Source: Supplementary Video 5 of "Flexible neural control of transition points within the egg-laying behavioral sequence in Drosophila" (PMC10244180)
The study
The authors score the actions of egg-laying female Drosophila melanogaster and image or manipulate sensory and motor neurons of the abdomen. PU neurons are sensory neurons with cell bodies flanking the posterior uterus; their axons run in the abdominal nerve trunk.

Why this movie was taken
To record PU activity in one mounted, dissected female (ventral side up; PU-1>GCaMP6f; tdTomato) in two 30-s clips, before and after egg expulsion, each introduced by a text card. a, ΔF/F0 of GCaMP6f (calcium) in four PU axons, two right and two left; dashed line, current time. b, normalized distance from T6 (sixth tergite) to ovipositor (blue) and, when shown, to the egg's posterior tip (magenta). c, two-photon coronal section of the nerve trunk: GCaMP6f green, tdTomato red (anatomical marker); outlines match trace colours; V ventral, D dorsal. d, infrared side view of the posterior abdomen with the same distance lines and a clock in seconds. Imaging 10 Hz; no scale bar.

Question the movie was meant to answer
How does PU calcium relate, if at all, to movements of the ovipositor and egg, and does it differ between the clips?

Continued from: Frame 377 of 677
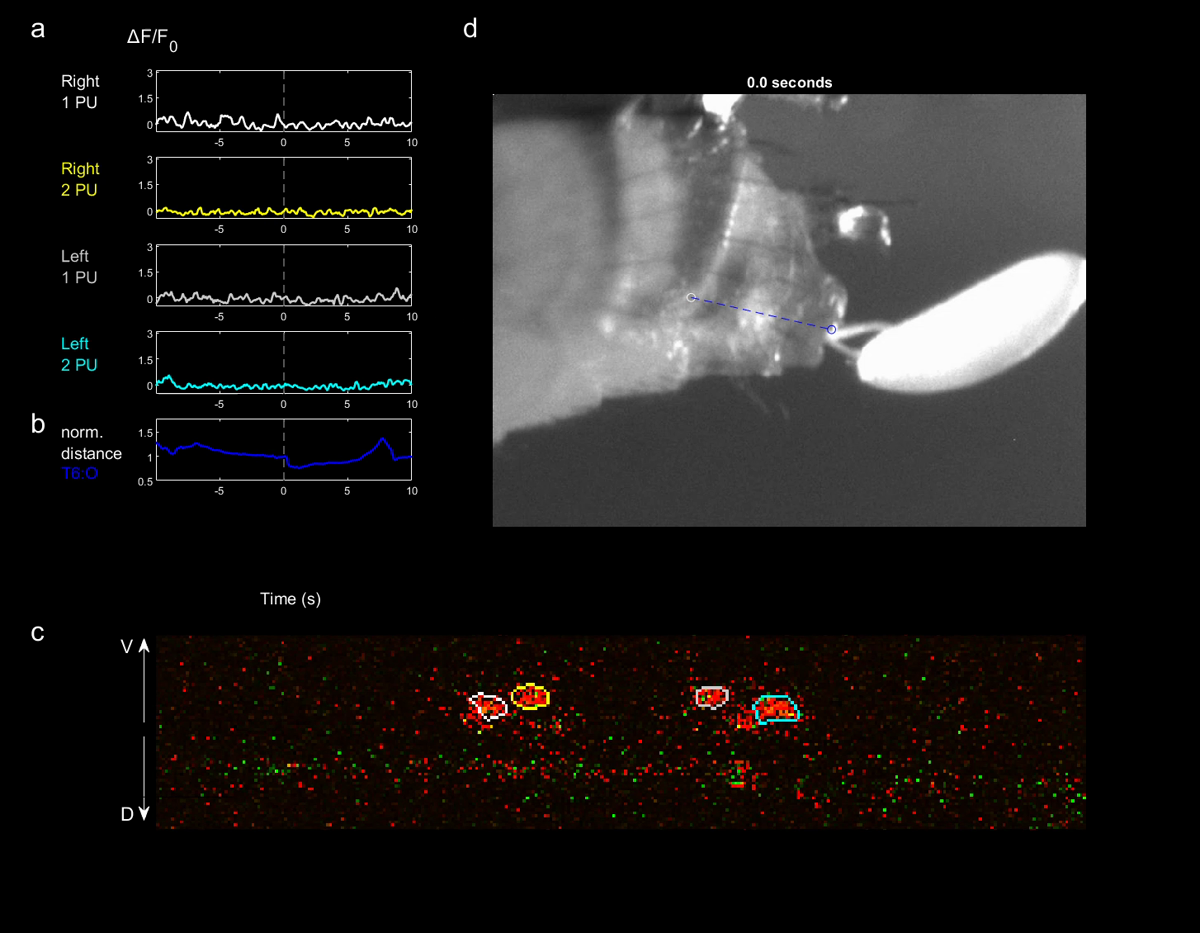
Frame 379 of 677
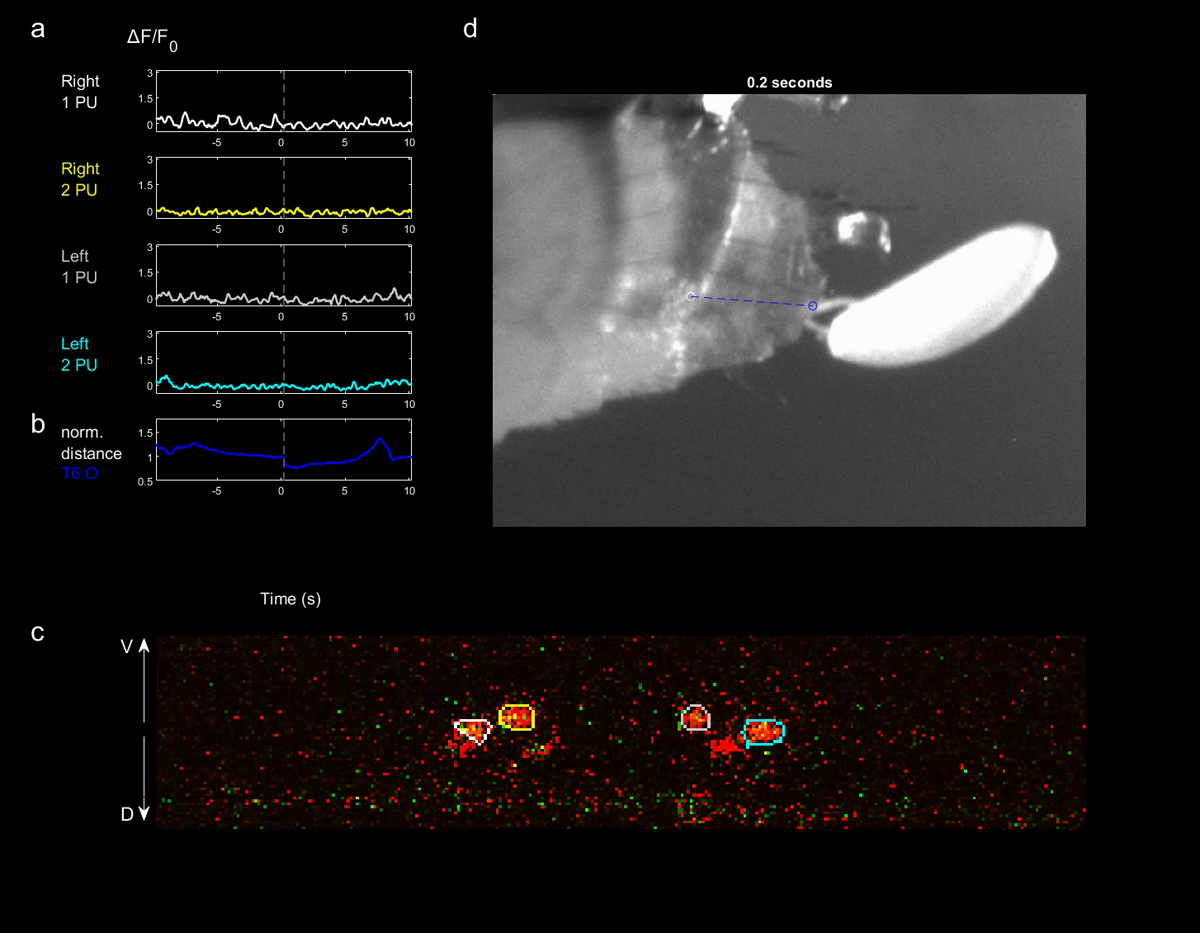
The female abruptly draws in her ovipositor, shortening its distance from T6 by about 15% in 0.2 s while T6 stays nearly still. A shortening this fast is probably an active muscle contraction, since she had been easing inward only slowly for several seconds. The laid egg is carried toward her along with the ovipositor, so its dorsal appendages are still mechanically attached, either gripped at the opening or stuck there by fluid.

The PU neurons do not respond. The four axons shift dorsally together as the abdomen moves and keep their tdTomato, while GCaMP6f stays near baseline. Too little time has passed for the indicator alone to settle this, but the plotted traces stay flat over the next few seconds, so sensor lag is not hiding a response. Rapid ovipositor movement and the tug of an attached egg therefore barely excite them. Retraction may relax the posterior uterus, however, so the extension near 7.7 s is the better test of stretch.

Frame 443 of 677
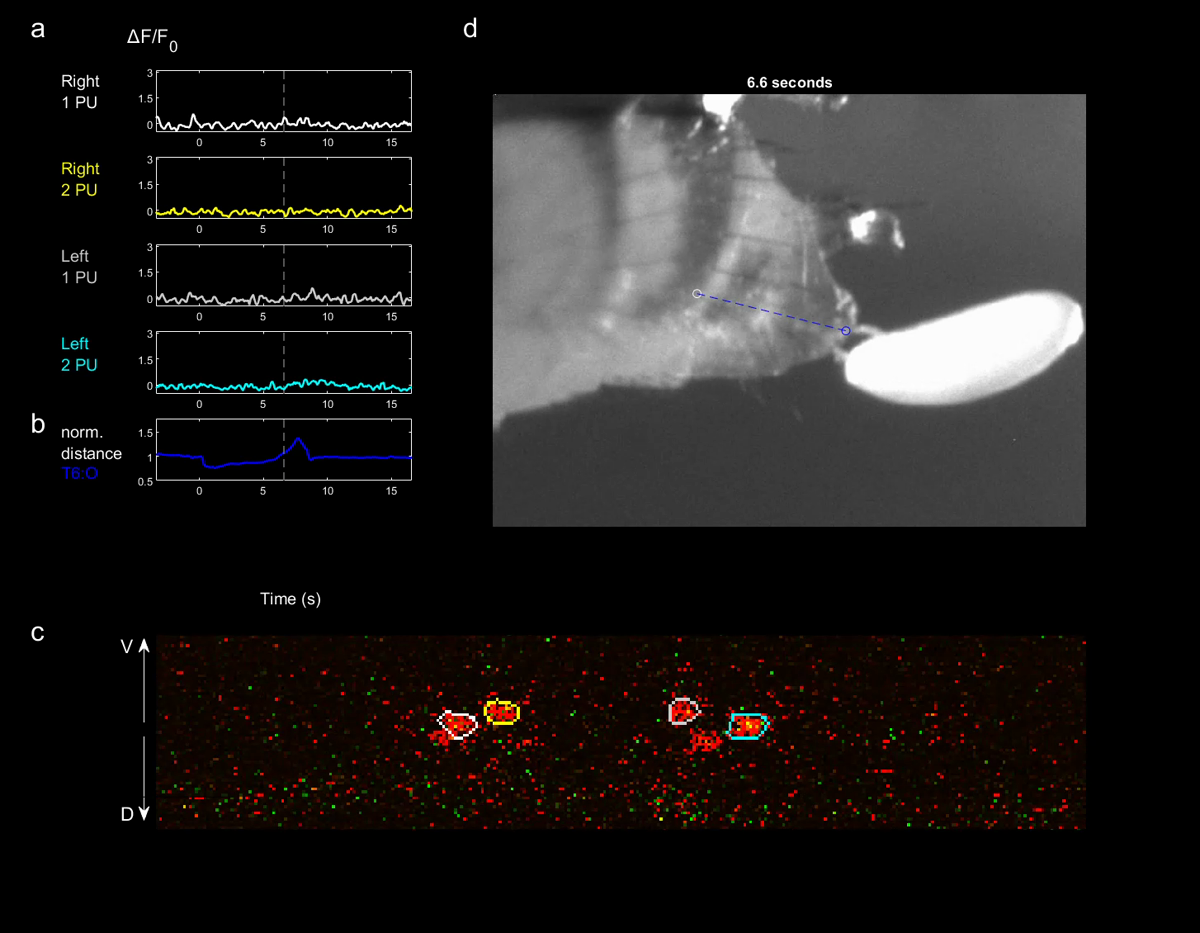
With her egg already laid, the female is starting a new ovipositor extension, and her PU neurons remain quiet. She finished retracting to about 0.75 near 1.2 s, let the ovipositor return slowly over about 4 s, then extended it faster, from about 0.9 to nearly 1.1 in the last second. The slow return is probably muscle relaxation and elastic recoil, and the faster phase active extension, though no muscle is visible. The egg moves along on its appendages, so it loads the ovipositor from outside without distending the uterus.

All four axons keep their tdTomato while GCaMP6f stays near baseline. The slow return is a weak test, because slow extension barely excited them even with the egg inside. The faster phase tests more, but its peak, near 1.4, is still about 1 s away. I earlier called the calcium there mere fluctuation; the plots show Left 2 slightly raised, near 0.3, for several seconds around it, so a weak response is possible.

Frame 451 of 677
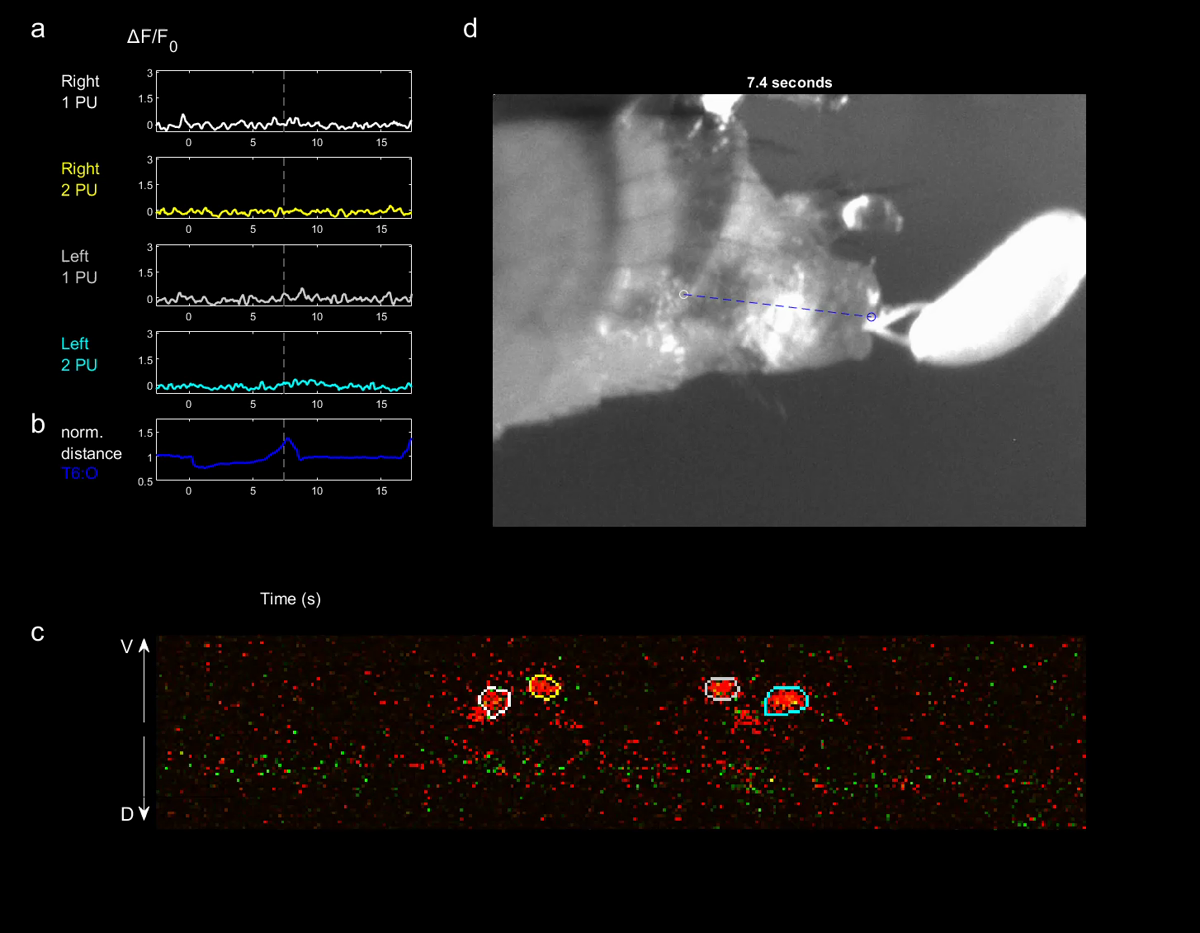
The female is now extending her ovipositor actively with no egg distending the uterus, and her PU neurons still barely respond. The T6-to-ovipositor distance grows by roughly a fifth in 0.8 s, to about 1.3, as the tip moves outward and T6 shifts slightly forward. The terminal wall unfolds and bright internal tissue appears beneath it, probably because muscle contraction and raised body pressure press it outward. The egg swings away from the opening and more of its appendages show, so they are being straightened or are slipping out.

All four axons shift ventrally together and keep their tdTomato, but GCaMP6f stays near baseline. The plots show only about 0.3 in Left 2 and a brief 0.5 in Left 1 over the next 2 s, so indicator lag hides no large rise. This extension already exceeds the 10% one that accompanied a Right 1 rise near 2 with the egg inside. That strengthens the case for egg-driven stretch or pressure, although the strongest pushes reached 1.5 to 1.6.

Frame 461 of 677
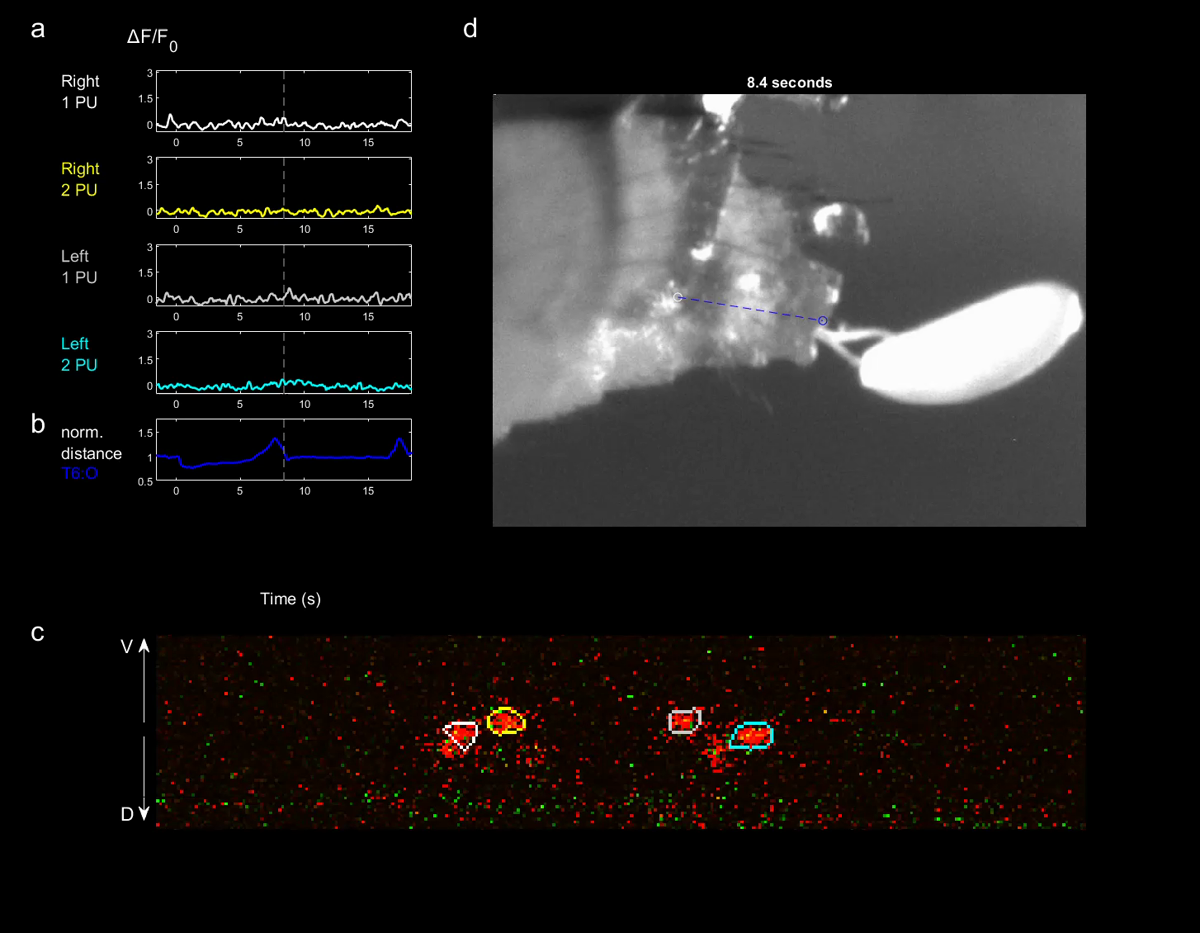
The female has ended this extension and is pulling her ovipositor back in, and her PU neurons let the whole cycle pass with almost no calcium response. The T6-to-ovipositor distance peaked near 1.4 about 0.8 s ago and has fallen by roughly a quarter, to near 1.0. Around the peak the end of the ovipositor gaped into two lobes and the two appendages emerged lying side by side; now the terminal wall folds up again as it shortens, probably through retractor contraction plus elastic recoil. The egg follows on its appendages, then swings ventrally late in the retraction, so it is still held only from outside.

The four axons shift dorsally together and keep their tdTomato, with GCaMP6f near baseline. Enough time has passed since the peak for a response like the earlier ones to appear. Left 1's coming 0.5 blip matches one in Right 1 near −0.5 s, when the ovipositor was still, so it is probably noise; Left 2's sustained 0.3 could be a weak response. Extension alone is evidently a poor stimulus. The plots show a similar extension near 17 s, which will test repeatability.

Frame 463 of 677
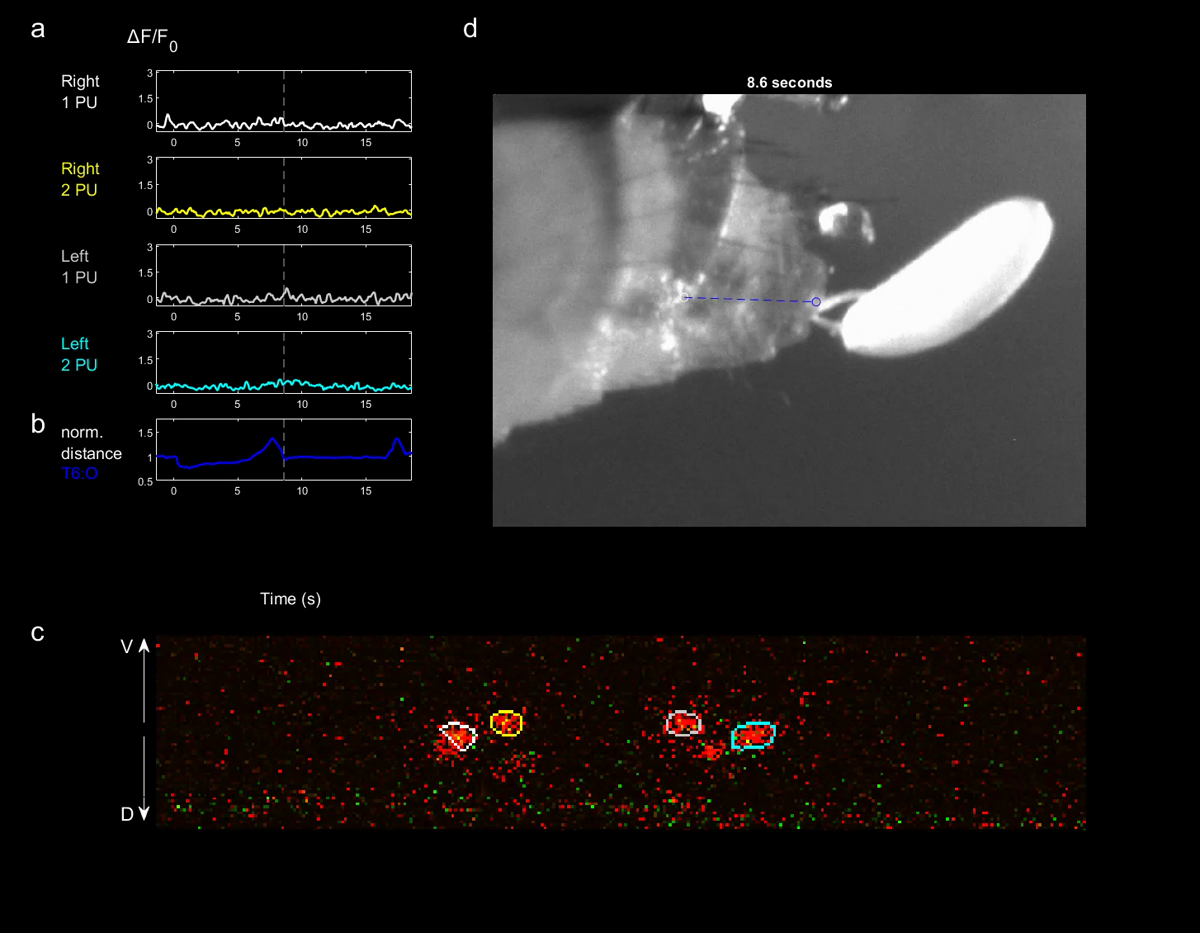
The female is finishing her retraction and bending the ovipositor dorsally as it shortens. In 0.2 s its distance from T6 drops by about another 10%, to slightly below 1.0, and the bright tissue near its tip draws back in as the terminal wall folds. A change of direction during shortening suggests that retractor muscles pull unevenly or relax at different times, though recoil of a bent wall could do the same. The egg swings dorsally too, rotating more than the ovipositor does, so it probably follows passively on its flexible appendages.

This quick bend with an egg tugging from outside still leaves PU calcium near baseline. The four axons hardly shift and keep their tdTomato. Left 1 is just starting its brief rise to about 0.5, so a weak response as retraction ends is possible, but the other axons show no matching rise and noise remains likelier. The plots then show about 8 s of ovipositor stillness before the next extension.

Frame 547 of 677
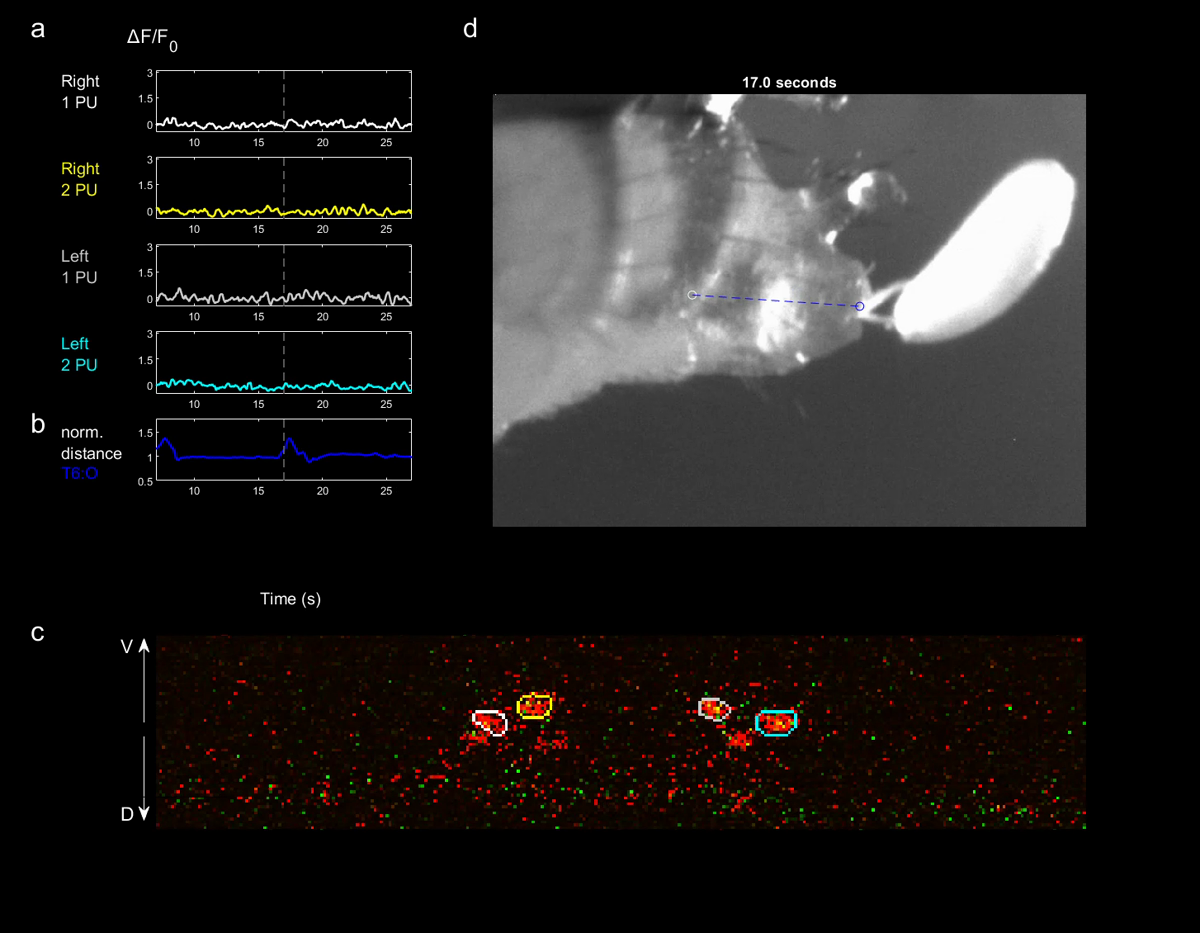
The female rested for about 8 s and is now extending her ovipositor again, faster and without the slow lead-in of the previous cycle. During the rest its distance from T6 stayed near 1.0 while the egg drifted ventrally, probably settling passively on its appendages. The ovipositor then lengthened by about a quarter within roughly half a second; bright internal tissue reappeared beneath the unfolded wall, and the egg swung dorsally as its appendages spread. The same sequence without a uterine egg suggests that the motor pattern outlasts expulsion. It may serve to shed the egg still attached, or be an abdominal contortion: in freely laying females, contortions with ovipositor extrusion increase within seconds of expulsion and are linked to ovulation of the next egg (PMC10713638).

The four PU axons shift slightly ventrally and keep their tdTomato, with GCaMP6f near baseline. The plots show a peak near 1.4 about 0.4 s ahead, and no large calcium rise follows. Left 2 does not repeat its earlier 0.3, so that was probably not a response. Left 1, however, reaches about 0.4 to 0.5 within 2 s after the peak, as it did last time, so I may have dismissed it as noise too quickly. Fast extension alone still excites PU neurons little.

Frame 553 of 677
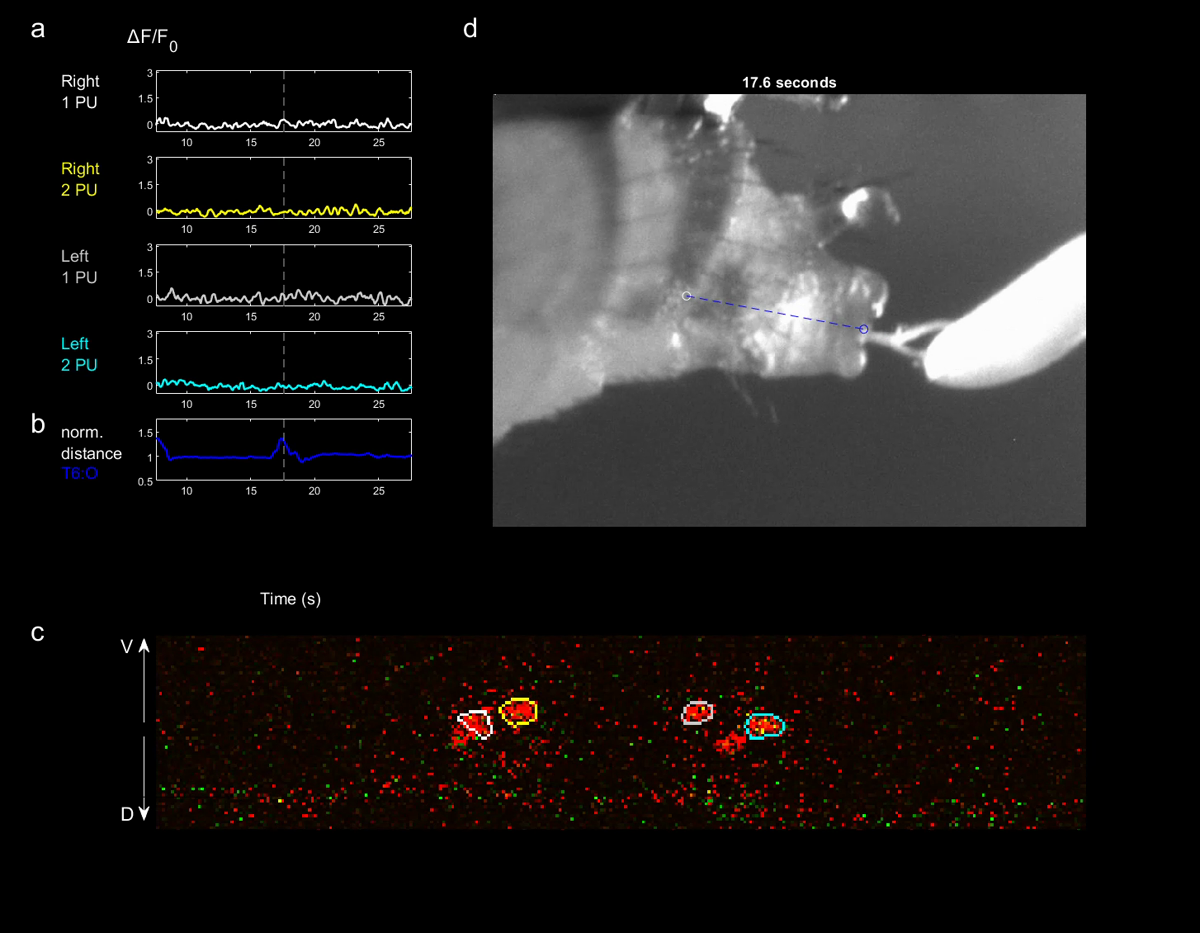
The female has reached the peak of this extension and is already reversing it, and her PU neurons still do not visibly respond. Her ovipositor lengthened until about 17.4 s, to near 1.4. It then shortened by nearly a tenth within 0.2 s as its tip bent ventrally and its end opened into two lobes. The lobes pull back unequally, so some of this shortening probably reflects bending and gaping, likely driven by uneven muscle action, though no muscle is visible. The egg swings ventrally and outward, and a length of its two appendages lying side by side now shows outside the opening. The same length emerged at the previous peak and went back in, so full extension evidently exposes it without freeing the egg.

All four axons keep their tdTomato with GCaMP6f near baseline, so opening the ovipositor and tugging on the appendages also excite PU neurons little. Left 1's coming 0.4 is matched by Right 2 near 23 s, when the ovipositor is still, so noise again looks likelier than a weak response.

